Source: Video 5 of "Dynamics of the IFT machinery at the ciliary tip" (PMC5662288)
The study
The authors film intraflagellar transport (IFT), the motor-driven traffic of protein trains along flagella, in living Chlamydomonas reinhardtii, a single-celled alga, and ask how trains and motors behave at the tip, where crowding hides individual ones.

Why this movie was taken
It follows the IFT motor dynein-1b, tagged with GFP on its light intermediate chain (D1bLIC-GFP, in a rescued d1blic mutant). In the PhotoGate method, a focused laser bleaches the outer part of a flagellum, is switched off to let a fluorescent particle in, then is pulsed near the base to bleach later arrivals. The cell is stuck to glass and imaged by total internal reflection fluorescence; brighter grey means more GFP. According to the caption, red borders mark pre-bleaching frames, a red line marks the gate, and arrows mark particles by direction: cyan towards the tip, magenta towards the base. Recorded at 10 frames per second, played in real time; no clock is visible. Scale bar 3 µm. The caption's window size (30.2 × 31.1 µm) does not fit the frame, so the match rests on the file name.

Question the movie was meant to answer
What does a dynein-1b particle do after it enters the flagellum, particularly at the tip?

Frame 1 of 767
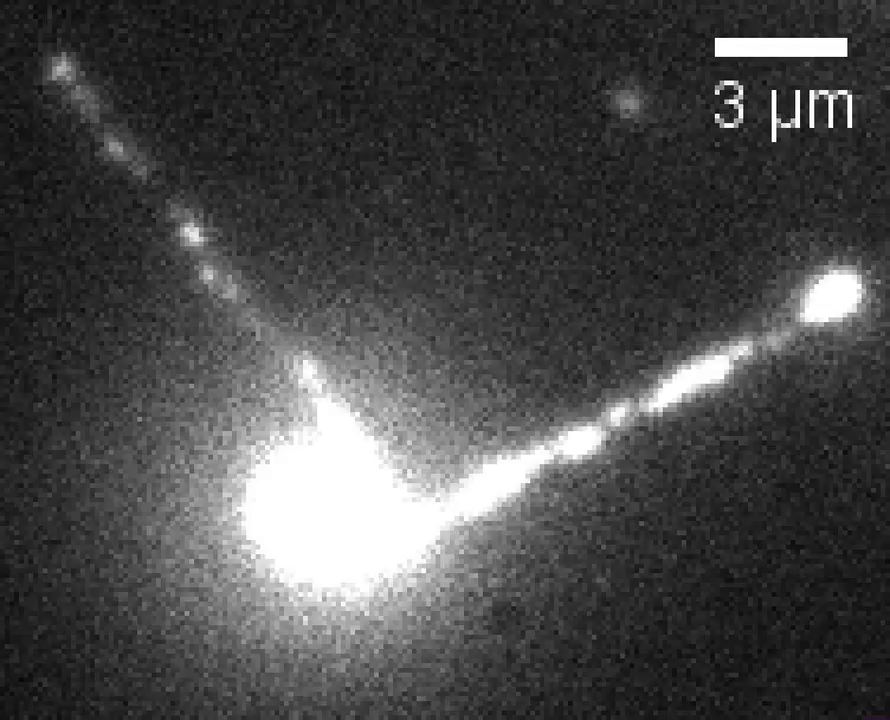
Dynein-1b, the motor that returns IFT trains to the cell body, is spread along both flagella of this *Chlamydomonas* cell and concentrated at the tip of one. From other work, kinesin-2 walks trains of IFT-A and IFT-B complexes along the axoneme's doublet microtubules to the tip, carrying dynein-1b as inactive cargo. At the tip the trains are remodelled, and dynein-1b becomes active and hauls material back to the base for reuse.

D1bLIC-GFP reports the dynein complex through its light intermediate chain. The cell body and the flagellar bases saturate the image, consistent with a large pool of dynein there that supplies the flagella. Each flagellum extends roughly 10 µm, near normal full length. One carries merged, bright patches and a large tip accumulation, the crowding that hides any single motor's turnaround. The other carries sparser, dimmer puncta, probably because it lies farther from the glass in the evanescent field or was partly bleached earlier; less dynein is also possible.

A single frame cannot show which way any particle travels. The bright flagellum still looks unbleached, so the gate should next clear its outer part and let one dynein particle be followed to the tip.

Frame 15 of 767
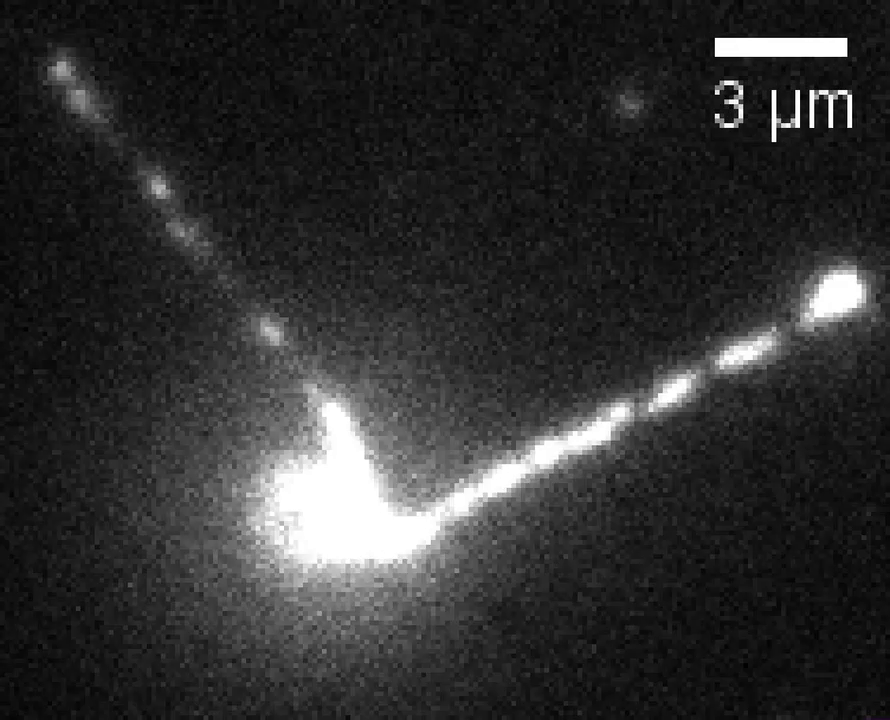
Kinesin-2 is probably carrying dynein-1b outward in both flagella, because the trackable D1bLIC-GFP particles all move toward the tips. In the dimmer flagellum, at least three puncta advance about 1.2-1.3 µm while roughly keeping their spacing, as expected of separate trains on the same axoneme. A bright patch in the other flagellum advances a similar distance toward its crowded tip. Each recorded image is repeated over three file frames, so the interval lasts only about 0.5 s and the trains move at roughly 2.5 µm/s. That is near the 2.1-2.2 µm/s reported for anterograde IFT in *Chlamydomonas* (PMC7652414), so kinesin-2 works at normal speed here.

No returning dynein can be followed here; weaker particles could be hidden by the outbound trains. The tip stays saturated, so its dynein turnover cannot be read, and the gate has not yet cleared it.

The cell-body signal shrinks within the first 0.3 s, while the background also dims and the flagellar puncta lose much less. Fading autofluorescence or settling illumination explains this better than dynein leaving, so the earlier note may have overstated the dynein pool.

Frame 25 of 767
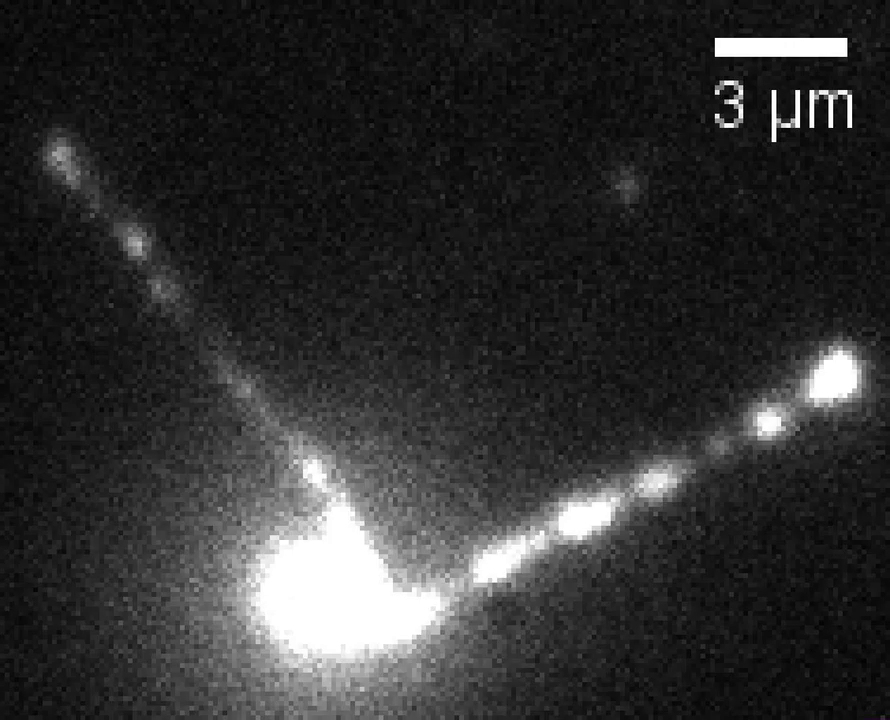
Anterograde transport continues in the dimmer flagellum, where three D1bLIC-GFP puncta advance another 0.7-0.85 µm relative to the flagellum in about 0.3 s, and a punctum now separates from the bright base, probably a train just entering. That is roughly 2.5 µm/s, as in the last interval and typical of kinesin-2 trains. The whole cell shifts with a spot beside it, so the stage moved; the cell did not glide.

The other flagellum has lost its nearly continuous dynein signal. Separate patches remain, with a dark gap near the base, and the tip accumulation is smaller. Because the dimming comes with the jump of the stage, a brief change of focus explains it better than bleaching or dynein leaving; gaps between trains could also contribute, and no gate line is visible. The patches no longer advance together, so outbound and returning dynein cannot be sorted.

The saturated cell-body area enlarges slightly, again more like a focus or illumination change than recruitment of dynein.

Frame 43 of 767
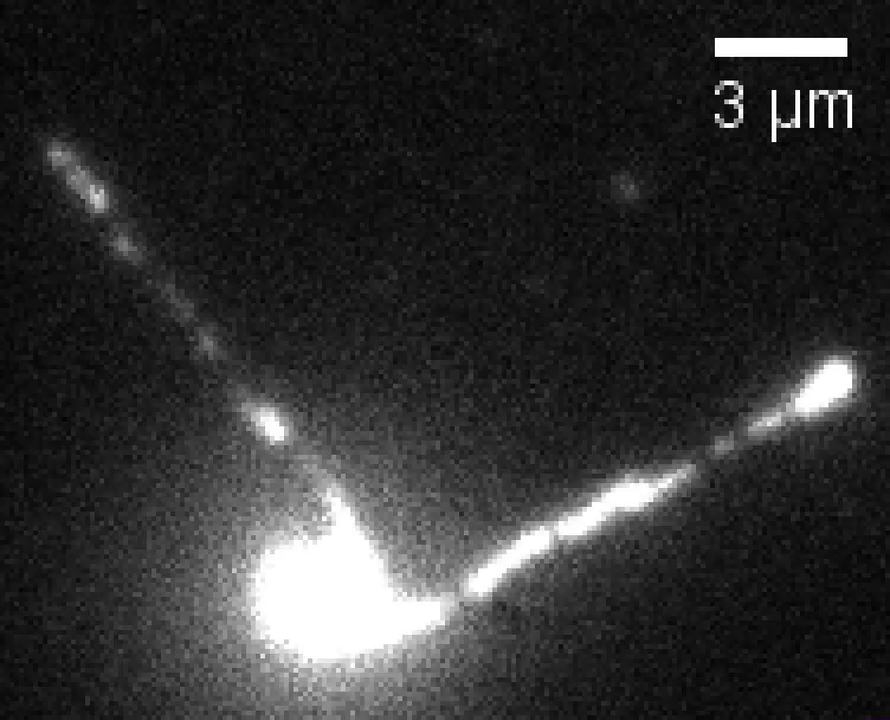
Kinesin-2 trains deliver dynein-1b to the crowded tip of the brighter flagellum: a punctum just short of it moves outward and merges with the tip accumulation. A larger patch behind also advances about 1 µm, so some outbound dynein can now be sorted there, unlike at frame 25. A weak streak then trails baseward from the tip, possibly departing dynein, but no separate returning particle resolves.

A faint punctum between these movers stays put. It is probably dynein stalled on the axoneme, perhaps in a paused train; in other work, trains pause when the membrane glycoproteins they carry adhere to the surface (PMC3679542).

In the dimmer flagellum, four puncta advance 1.3-1.4 µm in about 0.6 s (2.2-2.4 µm/s), still normal for kinesin-2.

Dynein signal in the brighter flagellum recovers within about 0.1 s of the stage jump, which supports a focus change as the cause of its dimming. It refills the proximal half and briefly bridges the basal gap, so uneven train entry probably accounts for that gap. The tip is still uncleared, hiding each motor's turnaround.

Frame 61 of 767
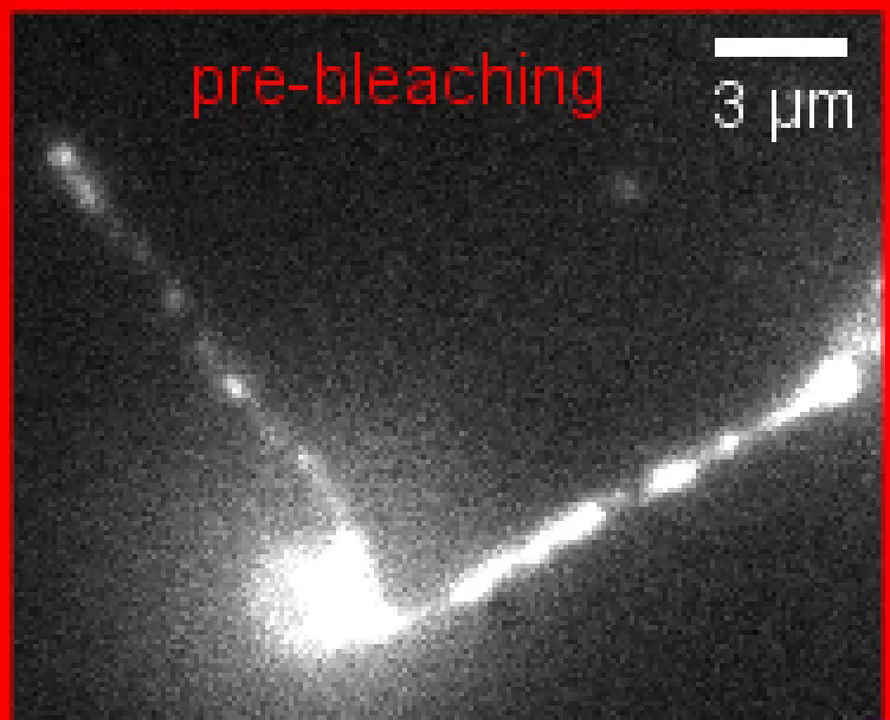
Dynein-1b now appears to be carrying material back toward the cell body in the brighter flagellum. A D1bLIC-GFP punctum just short of the tip moves baseward by about 0.9-1.1 µm, hardly moving at first and reaching nearly 3 µm/s by the end, close to normal retrograde speed. A larger patch closer to the base moves outward, quickly at first and then slowing. This is the first resolvable candidate for dynein acting as motor rather than cargo. Its emergence from the tip pool is hidden, so its turnaround is inferred. The returning punctum ends near the "stalled" one of my last note, so comparing endpoints alone would miss its movement.

In the dimmer flagellum, kinesin-2 probably still drives the two clearest puncta outward by 1.2-1.4 µm (about 2.1 µm/s), with a weaker one following from the base, and the brightest train runs into the tip.

The pre-bleaching label now marks the start of gating. A glow beyond the tip, with brighter background and cell body, probably comes from the bleaching laser, not newly arriving dynein. The tip remains saturated, so clearing has barely begun.

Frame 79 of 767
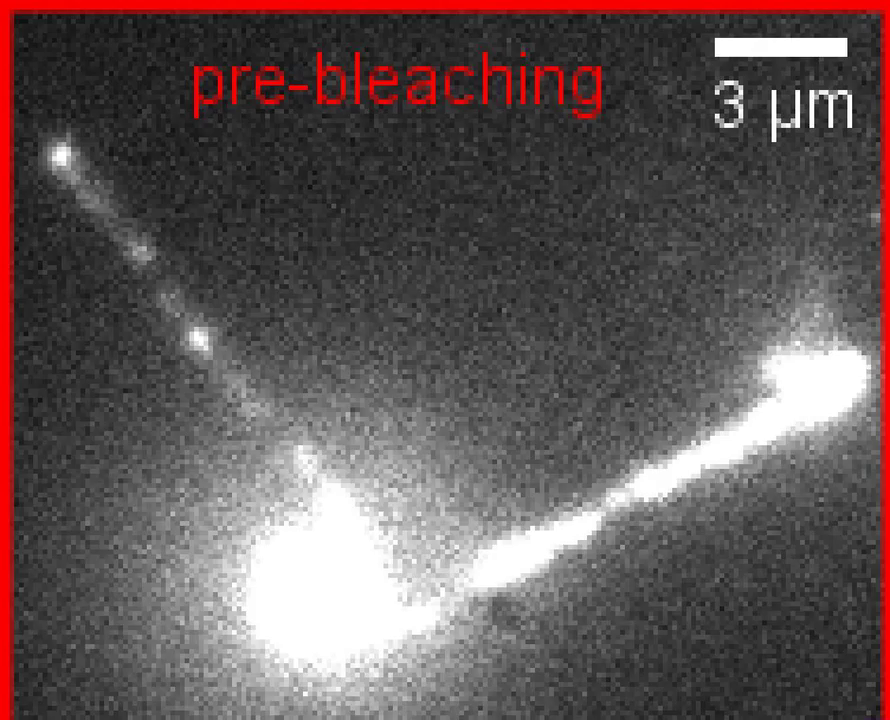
Kinesin-2 keeps carrying dynein-1b out along the dimmer flagellum, where the two clearest D1bLIC-GFP puncta each advance about 1.3 µm in 0.6 s (roughly 2.2 µm/s) while keeping their spacing. The tip focus sharpens as the streak behind it shortens, so a train has probably arrived and delivered its dynein. A punctum now near the base occupies almost the same place as one did earlier, but that one has moved outward; this is probably a later train.

In the brighter flagellum, the returning dynein candidate meets the larger outbound patch and merges with it, so its journey to the base cannot be confirmed. A punctum then crosses the mid-flagellum gap outward from the proximal patch, and the distal signal becomes continuous with the tip.

The glow beyond this tip moves onto it, strengthening the bleaching-laser interpretation. The larger tip and cell-body signals therefore probably reflect extra excitation and scattered light, not dynein accumulation. Stray light may also help fill the gaps between trains. The tip has not yet visibly bleached.

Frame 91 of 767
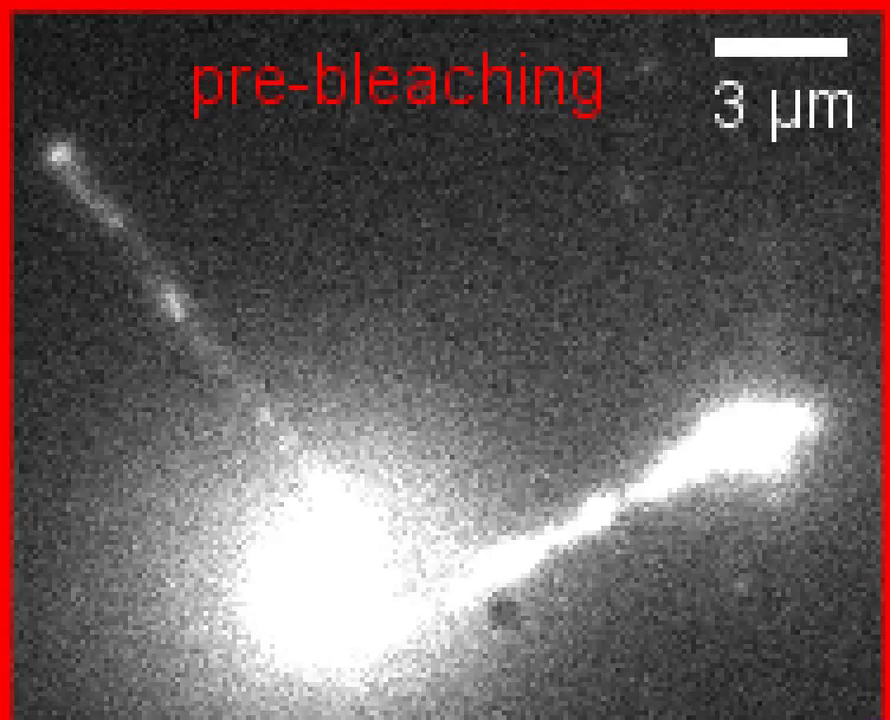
Dynein-1b at the brighter flagellum's tip is probably losing its GFP fluorescence to the bleaching laser. D1bLIC-GFP signal vanishes stepwise from the outermost 1.5 µm or so, while the broad glow shifts baseward along the flagellum. Loss that follows the glow fits a laser sweeping in from the tip. Retrograde transport would move discrete puncta, and a flagellum would not normally resorb this fast. The tip leaving the evanescent field is less likely but not excluded. The bleached motors are probably still there, only dark, so the retreating edge says nothing about dynein movement. The swollen distal signal and the wider haze around the cell body probably reflect laser light.

In the dimmer flagellum, kinesin-2 probably still carries dynein outward: the two clearest puncta between base and tip advance 0.9-1.0 µm in 0.4 s (about 2.4 µm/s). Its tip focus dims slightly, so no dynein visibly accumulates there.

The brighter flagellum's mid-length gap reopens, but the patches beside it show no consistent direction.

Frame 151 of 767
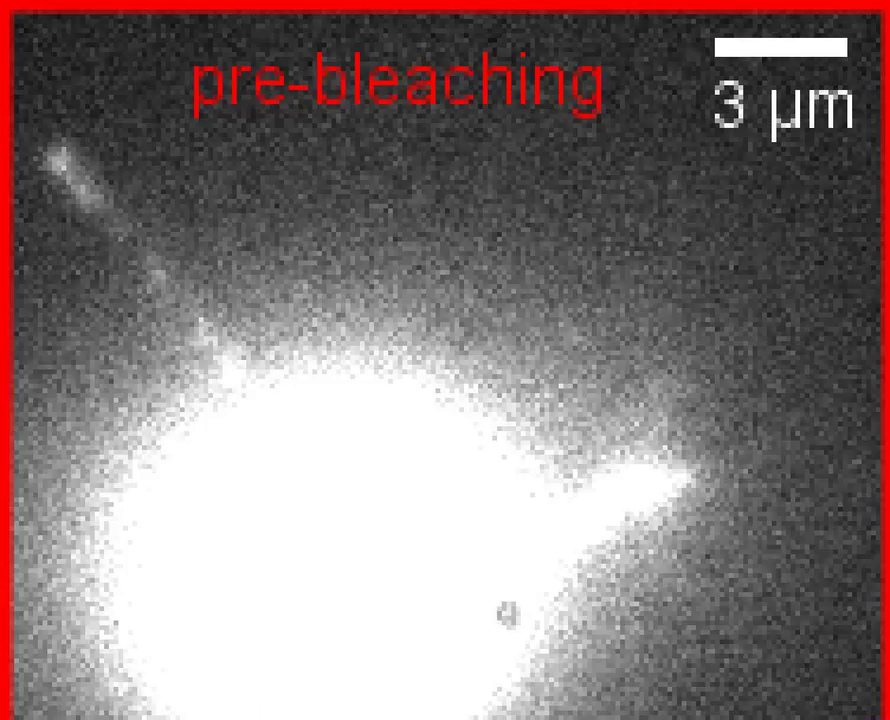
Dynein-1b in the outer half of the brighter flagellum has now probably been silenced optically, not removed. The D1bLIC-GFP edge retreats another 3.3 µm or so in two sweeps of the bleaching glow. The glow first moves in over roughly the outer quarter of the flagellum, then jumps back out beyond the lit signal. For about 0.3 s, two puncta at the lit edge move outward into the darkened stretch by 0.55-0.65 µm (about 2 µm/s). Kinesin-2 therefore still runs trains on this axoneme, which argues against damage, resorption or the tip leaving the evanescent field. The glow then lands on these trains and sweeps on toward the base, so they probably bleach before delivering visible dynein to the tip.

In the dimmer flagellum, kinesin-2 delivers more dynein-carrying trains. The brightest punctum crosses more than 3 µm at about 2 µm/s, then slows near the tip, and a fainter one arrives ahead of it. The tip signal stretches baseward as they come in; returning dynein there is not resolved. The cell's enlarged glow is probably laser-excited fluorescence and scatter, and now hides train entry at both bases.

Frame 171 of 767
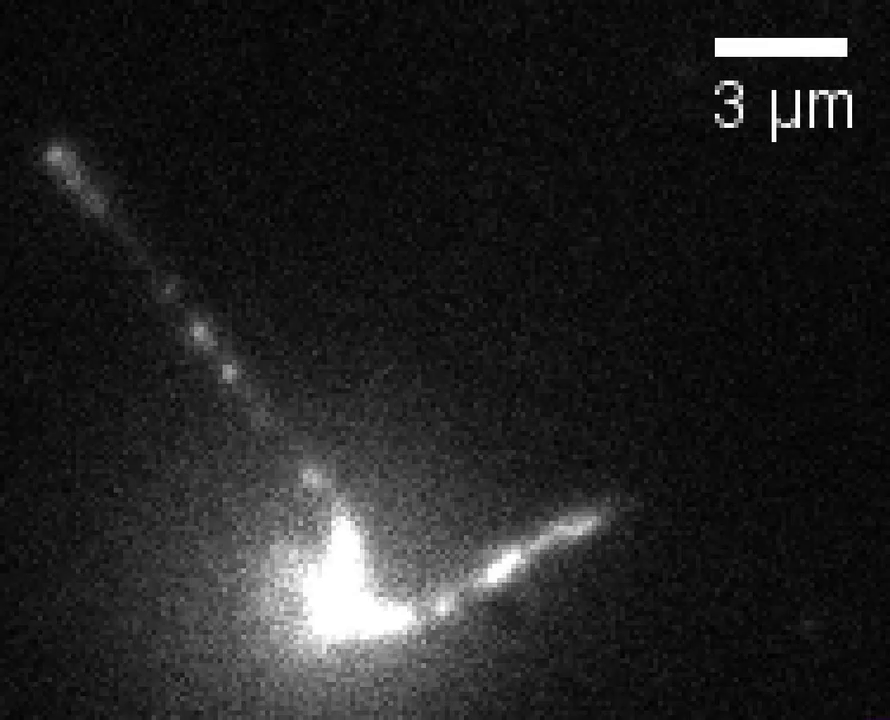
Kinesin-2 can now be seen loading both flagella with fluorescent dynein-1b, because the haze that hid the bases has vanished with the pre-bleaching label, confirming that the haze came from the laser. The brighter flagellum keeps D1bLIC-GFP only in its proximal 5 µm or so. Its outer half stays dark with the haze gone, as expected if the motors there are bleached.

No distinct particle has crossed into this dark stretch. The two main patches hardly advance and the gap between them fills, so dynein there may be paused or moving both ways; single motors could be too dim to see. Behind them, a punctum separates from the base and moves outward about 0.3 µm, probably an entering train.

In the dimmer flagellum, one train advances about 1.2 µm at 2.0 µm/s and narrows its distance to a slower one ahead, moving at about 1.5 µm/s, so trains do not always hold their spacing. Another leaves the base behind them. With no gate visible yet, no dynein has been isolated.

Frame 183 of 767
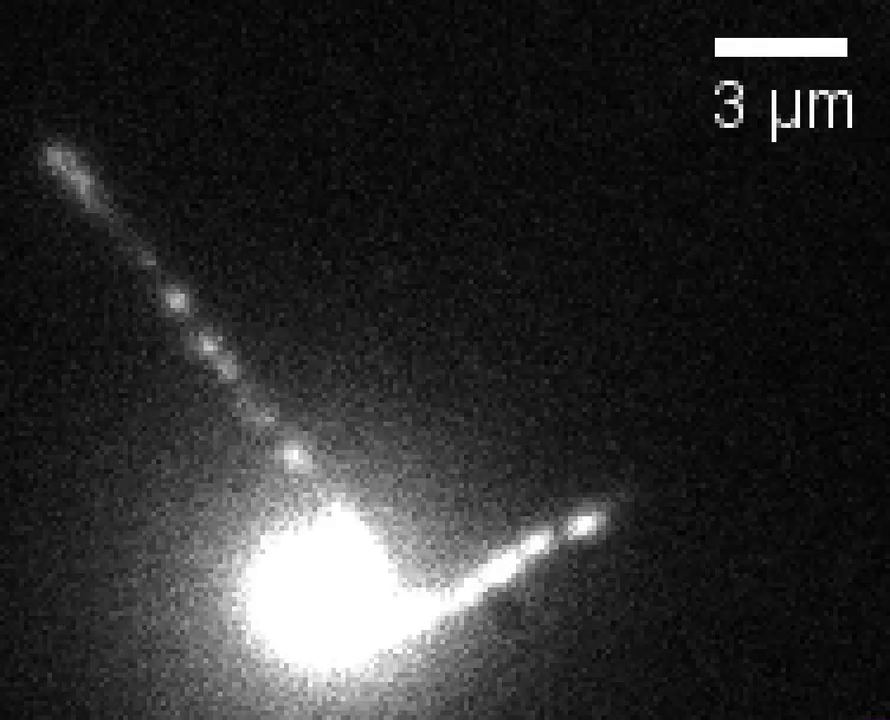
Kinesin-2 probably keeps carrying dynein-1b outward in the dimmer flagellum, where the two mid-length D1bLIC-GFP puncta advance 0.7-0.9 µm in 0.4 s (about 2 µm/s). The train that had just left the base covers only 0.6 µm or so, adding to the evidence that trains travel at different speeds.

In the brighter flagellum, the punctum entering from the base moves out about 0.4 µm before merging with the proximal signal. At the outer edge of that signal, the diffuse distal patch sharpens into a separate bright spot. Dynein has probably gathered into a paused or slow train there, since the spot barely advances and nothing distinct enters the dark outer half.

The saturated cell-body area swells at the end, too fast for dynein recruitment. The rest of the field hardly brightens, unlike during pre-bleaching, so a small change in focus or TIRF depth explains this better than returning laser light. No single dynein particle is isolated yet.

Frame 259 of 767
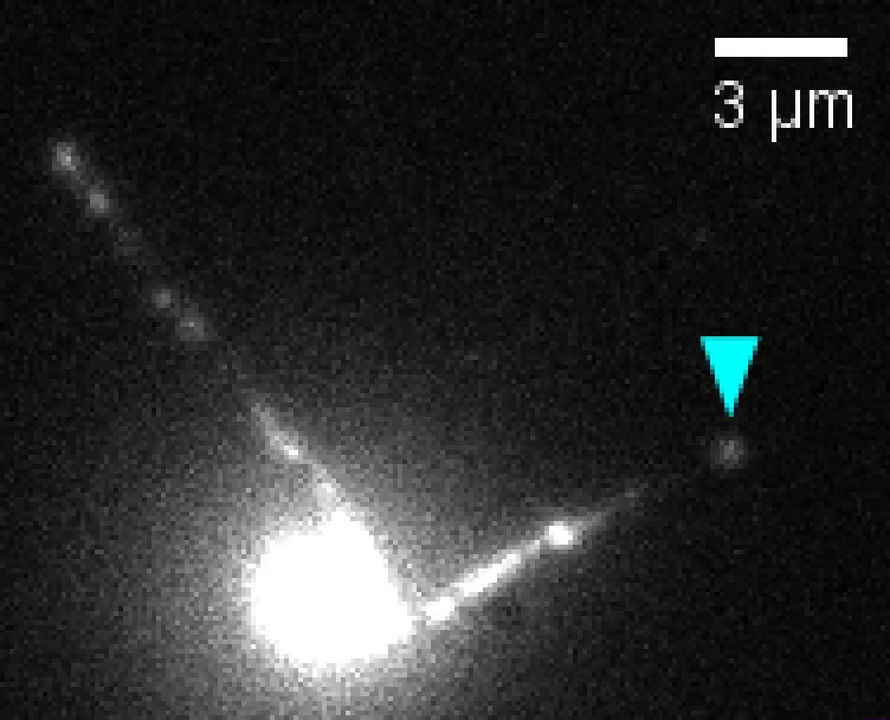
Kinesin-2 is now carrying one fluorescent dynein-1b particle through the bleached outer half of the brighter flagellum. The D1bLIC-GFP punctum that the authors mark as tip-bound splits from the bright spot at the outer edge of the unbleached stretch, leaves a dimmer remnant standing there, and runs outward about 3 µm in 2 s, a steady 1.5 µm/s. It started from unbleached dynein in the proximal half, so it shines where older motors are dark. It is the first isolated particle, though one train can carry several dyneins. A much fainter streak follows it.

Nearer the base, a bright patch sends a spot outward at a similar pace, while the rest spreads slightly baseward; opposing traffic or a paused remnant could explain this.

In the dimmer flagellum, dynein-1b now clearly acts as the motor. A bright punctum leaves the tip region and runs baseward about 7 µm in 2 s (roughly 3.5 µm/s, as reported for retrograde IFT in PMC7652414), passing two trains that kinesin-2 carries outward at about 1.8 µm/s. The cell-body haze shrinks and swells again, so its size is a poor measure of the dynein pool.

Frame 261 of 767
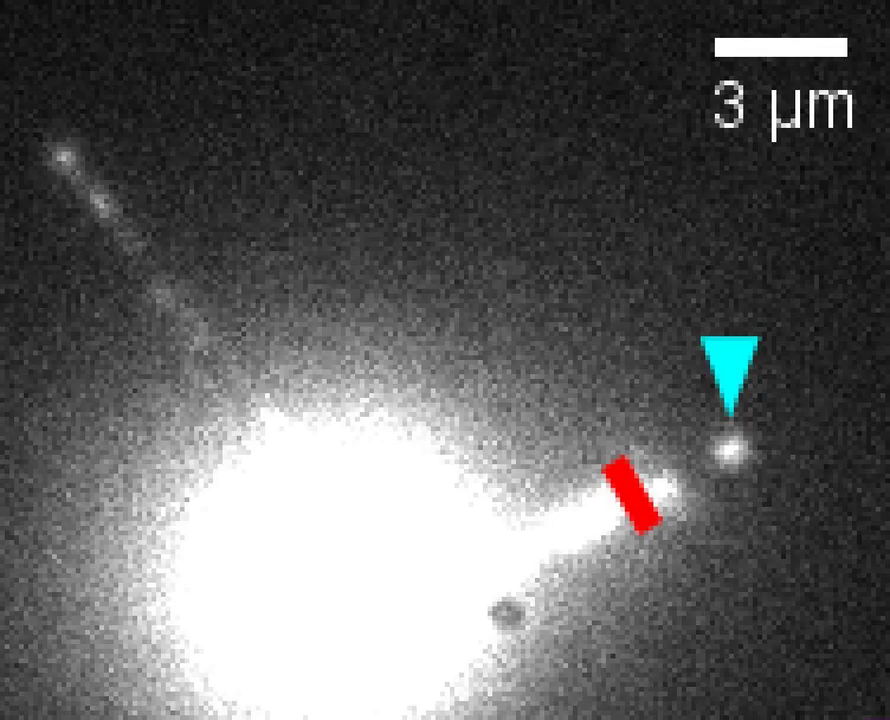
The marked dynein-1b particle is now being fenced off in the brighter flagellum: the gate line appears across the axoneme about 2.5 µm on the cell-body side of it. Later trains should still be carried through by kinesin-2, but with their GFP bleached, so this dynein could be followed without bright newcomers.

The particle stays almost in place and brightens within about 0.1 s, with no second punctum joining it. Extra excitation from the gate laser explains this better than recruitment of more dynein; that light could also bleach the particle early. The same pulse swells the cell-body haze and brightens the whole field, which supports its laser origin and hides both bases.

Isolation is not complete. D1bLIC-GFP signal also lights up just beyond the gate, about 1.7 µm behind the particle, where only a faint streak lay before. It is probably trailing dynein not yet bleached, perhaps with laser light scattered from the gate. In the dimmer flagellum, the distal puncta barely change; 0.1 s is too short to judge transport.

